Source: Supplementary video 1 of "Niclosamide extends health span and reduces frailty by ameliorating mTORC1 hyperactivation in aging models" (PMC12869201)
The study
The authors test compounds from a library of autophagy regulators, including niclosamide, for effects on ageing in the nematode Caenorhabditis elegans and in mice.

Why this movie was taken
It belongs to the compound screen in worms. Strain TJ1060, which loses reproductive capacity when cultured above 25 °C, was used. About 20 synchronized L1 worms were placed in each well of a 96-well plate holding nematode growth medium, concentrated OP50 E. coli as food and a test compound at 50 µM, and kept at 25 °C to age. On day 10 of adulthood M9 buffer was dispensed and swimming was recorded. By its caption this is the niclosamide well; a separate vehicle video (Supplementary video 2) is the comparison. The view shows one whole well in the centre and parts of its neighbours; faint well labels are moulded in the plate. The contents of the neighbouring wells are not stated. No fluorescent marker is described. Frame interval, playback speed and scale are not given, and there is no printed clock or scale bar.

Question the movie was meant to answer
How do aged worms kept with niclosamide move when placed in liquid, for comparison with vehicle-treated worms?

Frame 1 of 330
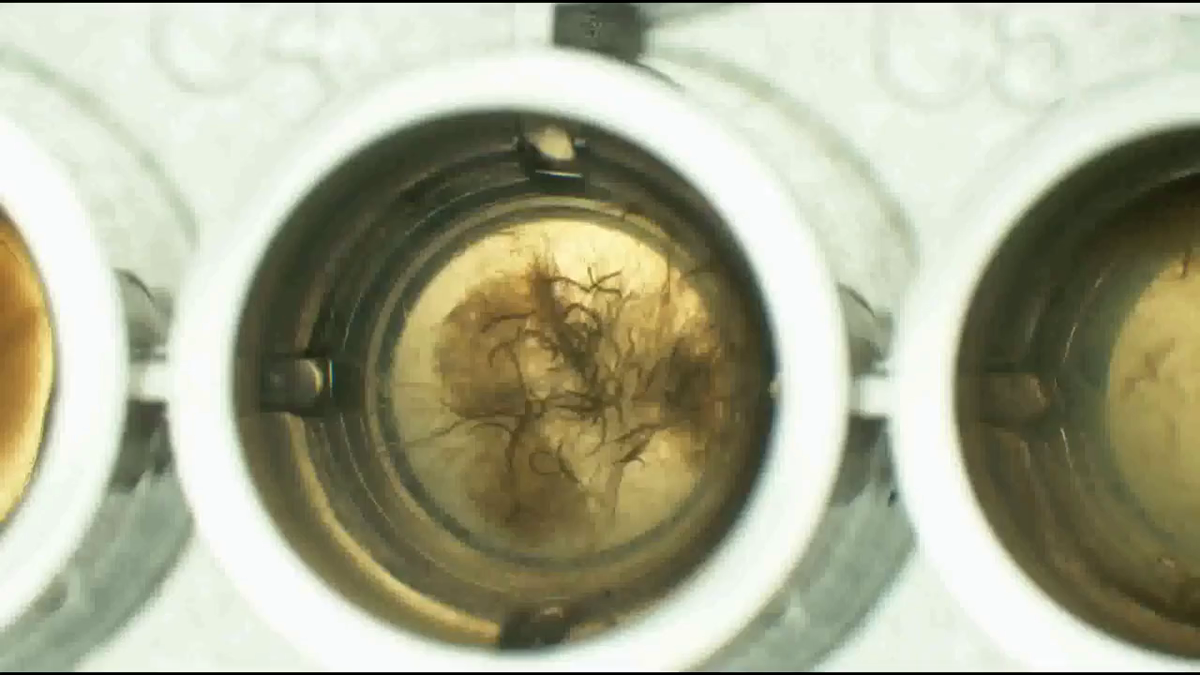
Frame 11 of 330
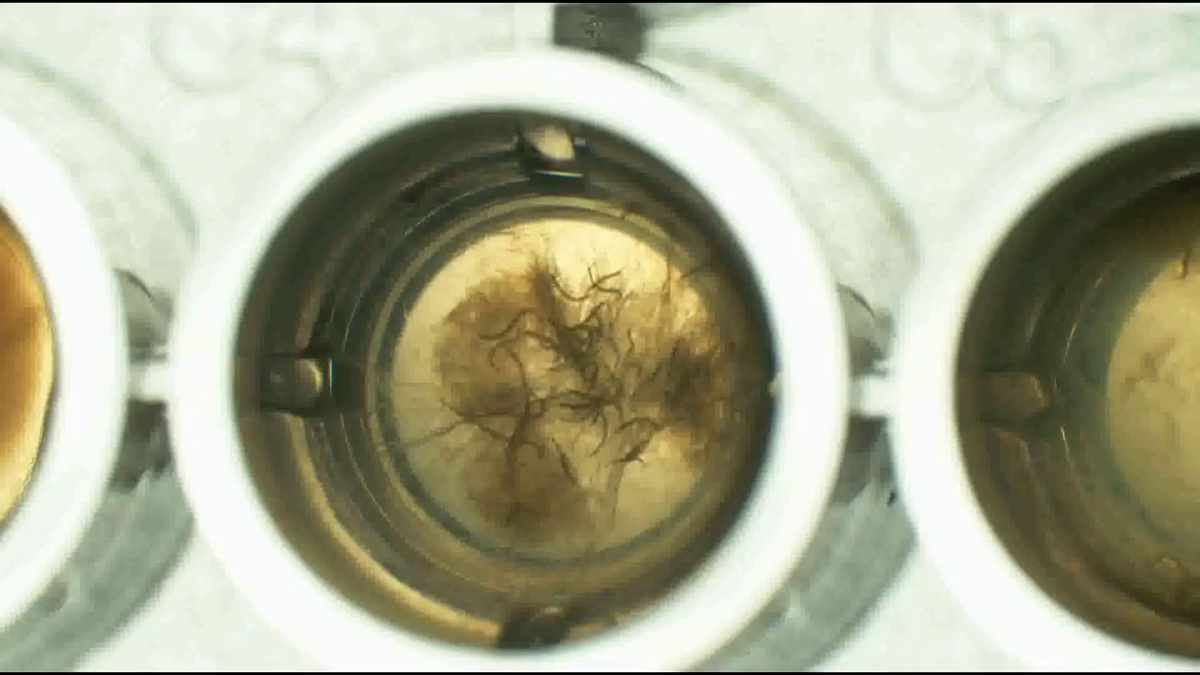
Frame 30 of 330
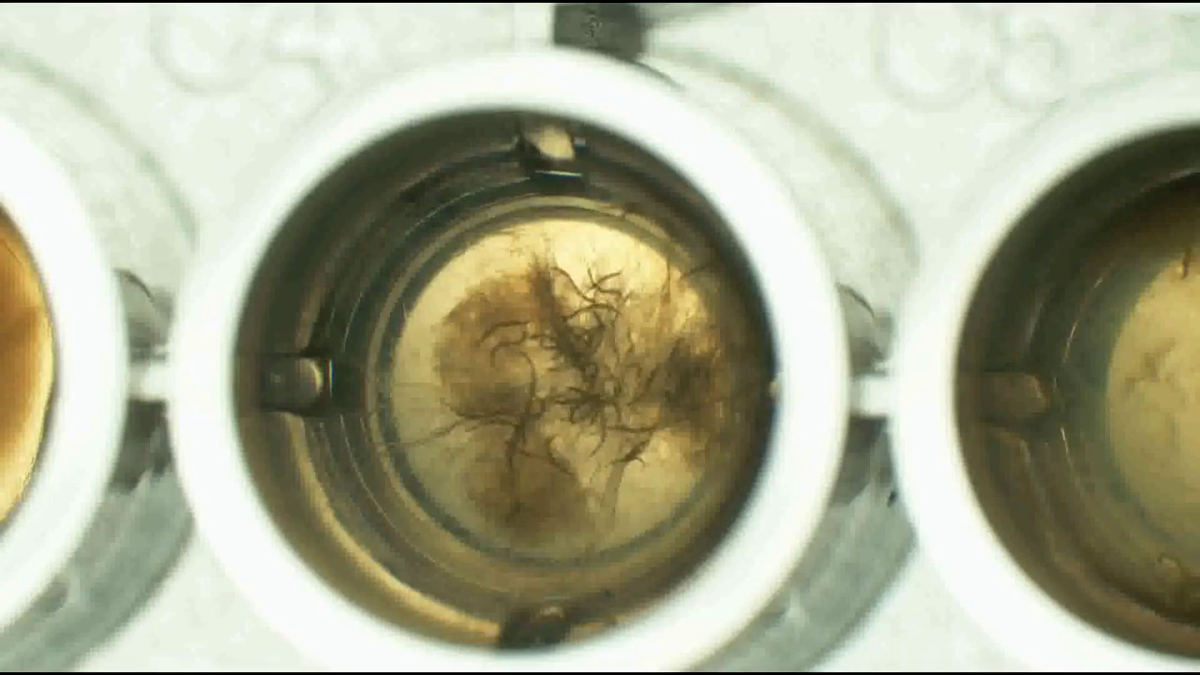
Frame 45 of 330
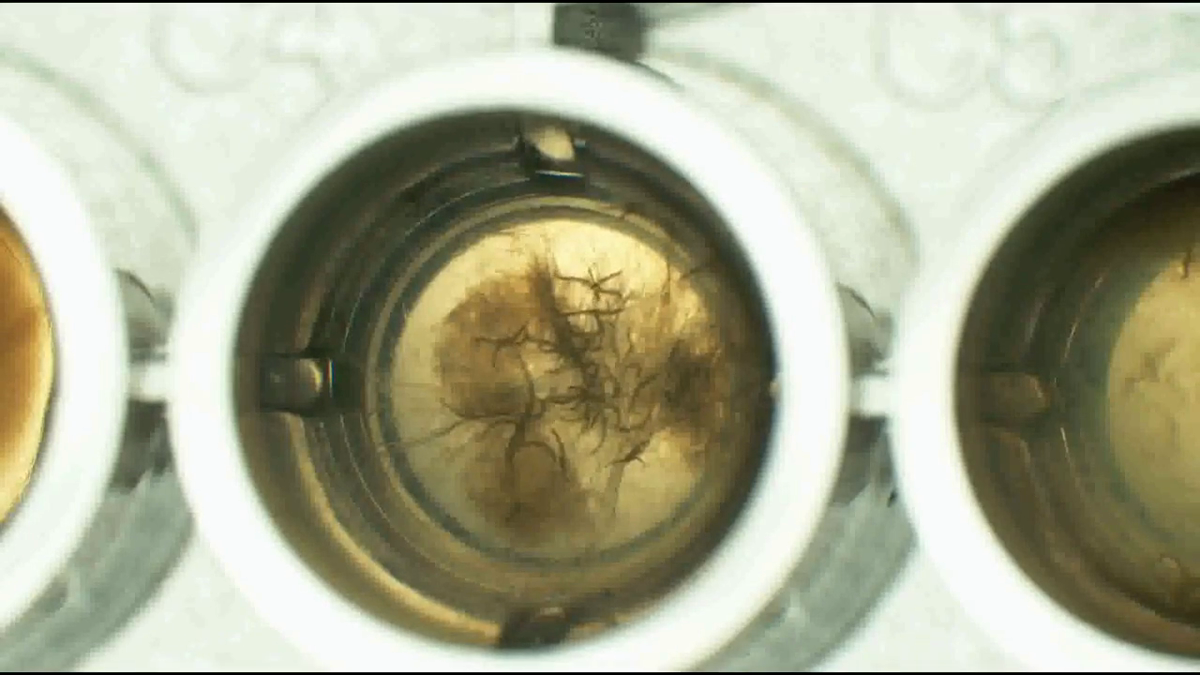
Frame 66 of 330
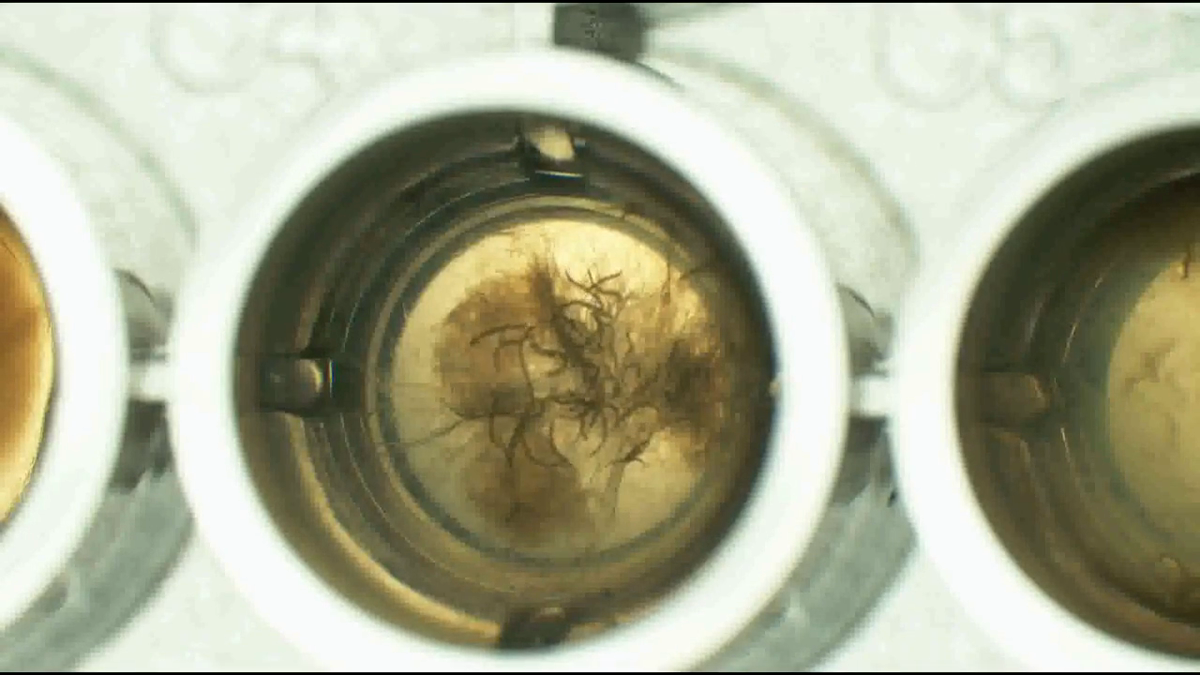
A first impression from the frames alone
Motionless needle-like tufts could be precipitated compound. Seen: a brush of fine straight strands stands at the top of the tangle. Thin strands also lie near the upper cluster, and a pointed, branched dark body stays in place in every sheet while worms move around it. Known: niclosamide is poorly soluble in water and can crystallise as needles, and 50 µM is plausibly near or above what stays dissolved. Inference: some strands may be drug crystals, which would make the real exposure lower, uneven and dependent on ingestion. Alternatives are filamentous bacteria, fungus, bacterial strings, or dead worms in the case of the spiky body. The image resolution cannot separate these.

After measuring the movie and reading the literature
Still tufts in drug well look like debris
In one well of old worms given niclosamide, a bristly tuft and a spiky body stay still throughout the film; the tuft has the colour of the food beside it and the one untreated well also holds still rods and strands, so drug crystals are not shown, though they cannot be excluded.

No test of identity can be run on this film: there is no polarised light, stain or worm-free well, and there is one niclosamide well and one vehicle well. What can be tested is whether the objects are still, what they look like, and whether the untreated well has them too.

Two of the three named objects are truly still. The tuft and the spiky body match their own time median in 330 of 330 frames, while the moving worm centre does so in 4 of 330. The third, the strands near the upper cluster, is mixed. Dark forked strands there are moving worms, while fainter still hair-lines remain, with a crispness that depends on compression. The tuft is a broad brown band with a frayed tip, and the spiky body has a curved hook.

The drug idea has a sound chemical premise. Published solubility is about 5 uM at pH 7.0 and niclosamide grows needle masses in buffer, so 50 uM exceeds equilibrium. The film does not bear it out. At matched density the tuft has the colour of the food beside it. If the well held 100-200 uL, the whole dose is 1.6-3.3 ug, and the spiky core alone would be 3.6 ug as solid drug. The vehicle well also has still strands and two crossing straight rods, with still ridges equally or more dense and equally straight.

Several results go against my reading. The vehicle well has no matching brown tuft. The tuft tips are slightly yellower than food. Most still ridges in the niclosamide well are straight. The ridge test found 40 of 40 drawn lines at 20% contrast but 7 of 40 at 10% and none at 5%, so it cannot exclude faint needles. Food patches differ in colour among themselves, and 'dead worm' for the spiky body rests on shape only.

The source paper does not mention the tufts but says niclosamide crystallised on NGM above 200 uM. It describes no precipitate check in the dried screening wells. Fig. 1, the graphical abstract, Fig. 6 and the supplement text show or describe no well.

Seen: still, food-coloured, frayed material in one well. Inferred, about 70%: dried food film with dead or immobile worms. Crystals among the faint lines remain possible at about 15%. Viewing a worm-free drug well beside a solvent well under polarised light would decide it.

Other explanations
1. Niclosamide crystals in any of the still objects, about 15% (in the bulk tuft or spiky body, about 5% of this). FOR: published solubility about 2.5 uM in acid and 5 uM at pH 7.0, and needle masses grow in buffer; both monohydrates are needles; so 50 uM is above equilibrium. AGAINST: authors report crystallisation only above 200 uM on NGM plates, although that is another format; food-like colour, curved parts, bulk against dose, straight still rods in the drug-free well.

2. Fungal or other filamentous growth, about 8%. FOR: radiating fringe on the tuft. AGAINST: no branching network resolved and no report of contamination; growth is untestable in a short film.

3. Fibres, agar cracks or plastic scratches as the main cause, about 5%; likely for some single lines at the left edge. AGAINST: do not explain the brown band.

4. Compression alone, about 2%. It changes crispness, but tuft and spiky body hold in 330 of 330 frames.

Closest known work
Nearest: PMC12869201 (opened), the source paper. Same: niclosamide crystallises in worm medium. Differs: above 200 uM, on plates. What would be left as new is only crystals at 50 uM in the dried 96-well format, which is not shown here.

PMC10101733 (opened at passages): solubility against pH and needle masses grown in buffer. Differs: excess tablet powder, no worms, agar or bacteria.

PMC10950297 (opened at passages): both monohydrates are needles, grown from organic solvents.

PMC6718421 (opened at passages): compounds at 30 uM crystallise inside the worm pharynx, and some precipitate in the medium; birefringence is the test. No passage on niclosamide came back.

PMC7252395 (abstract only): OP50 is defective in biofilm formation, which weighs mildly against a true biofilm, not against dried food film.

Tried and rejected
Automatic tuft segmentation merged with food and was discarded. Single-point colour was replaced by many-pixel and density-matched colour, which shows colour cannot identify material because food patches differ among themselves. Ridge counts cannot separate crystals from film edges or dead worms; the ratio depends on threshold and the vehicle movie is sharper. The right-hand neighbour well shows only film and smudges, and neighbouring contents are unstated. My earlier argument that curved parts exclude needles is narrowed: it applies to the spiky hook and left line only, since most detected still ridges are straight in both wells. A search on contamination gave nothing usable.

